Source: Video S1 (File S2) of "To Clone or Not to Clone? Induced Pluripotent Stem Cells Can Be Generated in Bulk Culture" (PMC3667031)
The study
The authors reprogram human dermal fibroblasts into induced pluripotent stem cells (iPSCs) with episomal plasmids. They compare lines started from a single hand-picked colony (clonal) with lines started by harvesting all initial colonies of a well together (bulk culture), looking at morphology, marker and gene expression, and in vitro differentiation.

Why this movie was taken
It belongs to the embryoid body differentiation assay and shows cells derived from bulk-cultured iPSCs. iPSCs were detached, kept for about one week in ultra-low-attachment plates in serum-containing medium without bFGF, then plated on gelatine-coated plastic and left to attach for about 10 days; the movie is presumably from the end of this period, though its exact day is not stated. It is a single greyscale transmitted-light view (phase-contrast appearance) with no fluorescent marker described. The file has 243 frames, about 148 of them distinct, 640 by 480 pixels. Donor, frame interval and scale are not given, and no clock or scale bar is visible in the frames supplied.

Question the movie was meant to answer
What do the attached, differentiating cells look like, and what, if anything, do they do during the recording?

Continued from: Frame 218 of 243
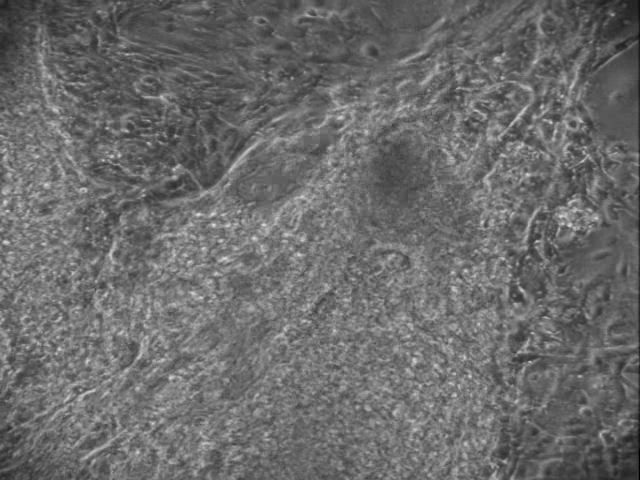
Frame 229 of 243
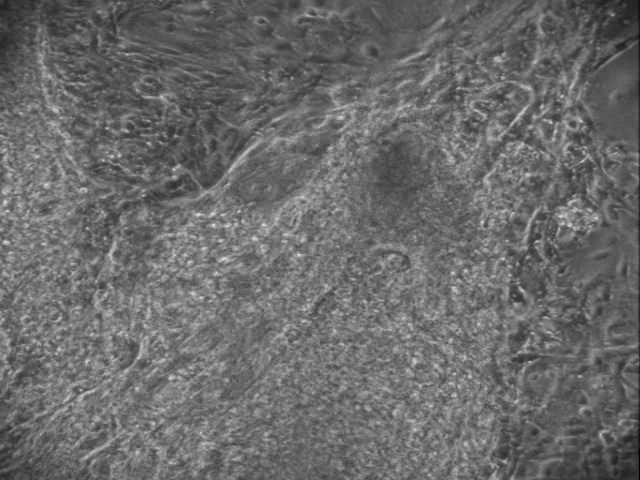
The tissue rests after its seventh contraction, with no further beat by frame 229. The arched fold, the groove beside it and the curved strand in the lower left of the sheet hold the same positions from frame 218 onward. The dense patch keeps a steady tone relative to its still surroundings and regains only fine grain, so no residual contraction is visible.

The fibrous tissue above the taut strand and the flat cells at the right margin have shown no twitch of their own in the frames examined; only the taut strand itself is tugged a little with each beat. Contractile cells therefore probably make up only part of this outgrowth, as expected when an embryoid body differentiates without directed cardiac induction. If they are cardiomyocytes, neighbouring non-muscle cells would mainly supply anchorage and elastic load. At the same rhythm, the eighth beat should begin near frames 240–243, right at the end of the recording.

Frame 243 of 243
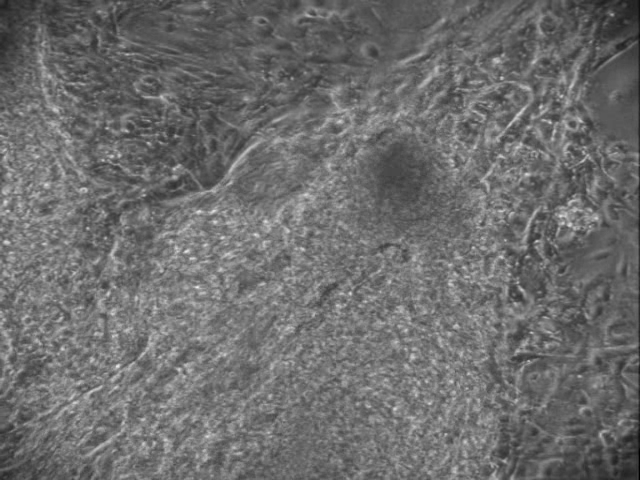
The tissue starts an eighth contraction just as the recording ends, within the predicted window. The sheet rests through frame 241. By frame 243 the dense patch has darkened and become more compact, the arched fold is narrower and raised, the groove has moved up the diagonal toward the patch, and the right margin stays still. The lower-left tissue has already reached its usual full shift, while the tissue just beneath the patch has not, which matches the earlier order of lower left first. Early shortening is fast, within about three frames of rest, but the later pull near the patch and the relaxation are not recorded.

Seven cycles average about 33 frames, with no clear slowing and a similar pull each time. These bulk-cultured iPSCs have therefore produced spontaneously rhythmic contractile tissue, most probably coupled cardiomyocytes driven by their own pacemaker activity and embedded among passive cells. Cardiac identity still needs troponin or alpha-actinin staining, or electrical recording, and the beat rate needs the frame interval.

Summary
The attached embryoid body is a mixed tissue in which one large region, nearly half of the view, contracts spontaneously and rhythmically while its surroundings stay passive. Eight contractions become obvious near frames 14, 49, 81, 113, 145, 179, 210 and 243; the last is cut off by the end of the recording. Intervals are 31–35 frames, averaging about 33, but held frames blur each onset by a few frames. Each beat has an order: the lower-left diagonal tissue shortens first and moves farthest, about twice as far as the fold; then the fold, groove and tissue around the dense patch are drawn in, and the patch darkens. Visible movement lasts about six frames; the sheet then returns to nearly the same resting shape (frames 64, 130, 208).

The likely mechanism is that pacemaker activity brings coupled cardiomyocytes to threshold, an action potential triggers calcium release, and myosin shortens the sarcomeres. Calcium removal then ends the force, and stretched matrix and passive neighbours re-lengthen the tissue. The mechanics are visible; the electrical and calcium steps are inferred from other work.

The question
The differentiating cells form a dense, granular, multilayered-looking sheet, bordered by taut fibrous strands and by flatter cells at a thin margin. Part of the sheet beats spontaneously throughout the recording. The movie answers clearly what the cells look like and do: compare rest at frames 64 and 130 with contraction at frame 145, and see the eight displaced bands in the kymograph.

It answers only partly what they are. Regular, local, reversible beating makes cardiomyocytes most likely, but no marker confirms this, and spontaneously twitching skeletal myotubes can also arise from embryoid body-like aggregates of human pluripotent cells (PMC4672046). The beat rate cannot be given without a frame interval. One view cannot show how often bulk-cultured lines beat or whether clonal lines differ.

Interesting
1. Contraction has a repeatable direction. At frames 143 and 177 the lower left and the band beside the fold first edge toward each other; from frame 210 to 212 the lower-left strand already falls back while the patch side is still being drawn in. The lag is about two or three frames and the order is fairly sure. Its cause is not: excitation may spread that way, or cells may fire nearly together but shorten at different speeds, and in iPSC-derived cardiomyocyte sheets contraction order need not follow electrical order (PMC7511828). Fast voltage and calcium imaging, then a gap-junction blocker, would separate these.

2. The rhythm shows no progressive slowing and no extra beats. One dominant pacemaker could entrain the network, or all the cells could be similarly automatic. Confidence is moderate, because intervals are coarsely sampled. Multielectrode mapping would locate the origin, and ivabradine or altered sodium-calcium exchange would test the pacing mechanism.

3. The sheet regains its resting shape after seven complete beats. The right margin and the fibrous tissue above the sheet stay still, while the taut edge strand is tugged a little in each beat. Non-muscle cells and matrix may anchor and re-stretch the muscle. The recovery is clear; their role is a guess. Laser-cutting the strand, with traction-force imaging and collagen and fibroblast staining, would test it.

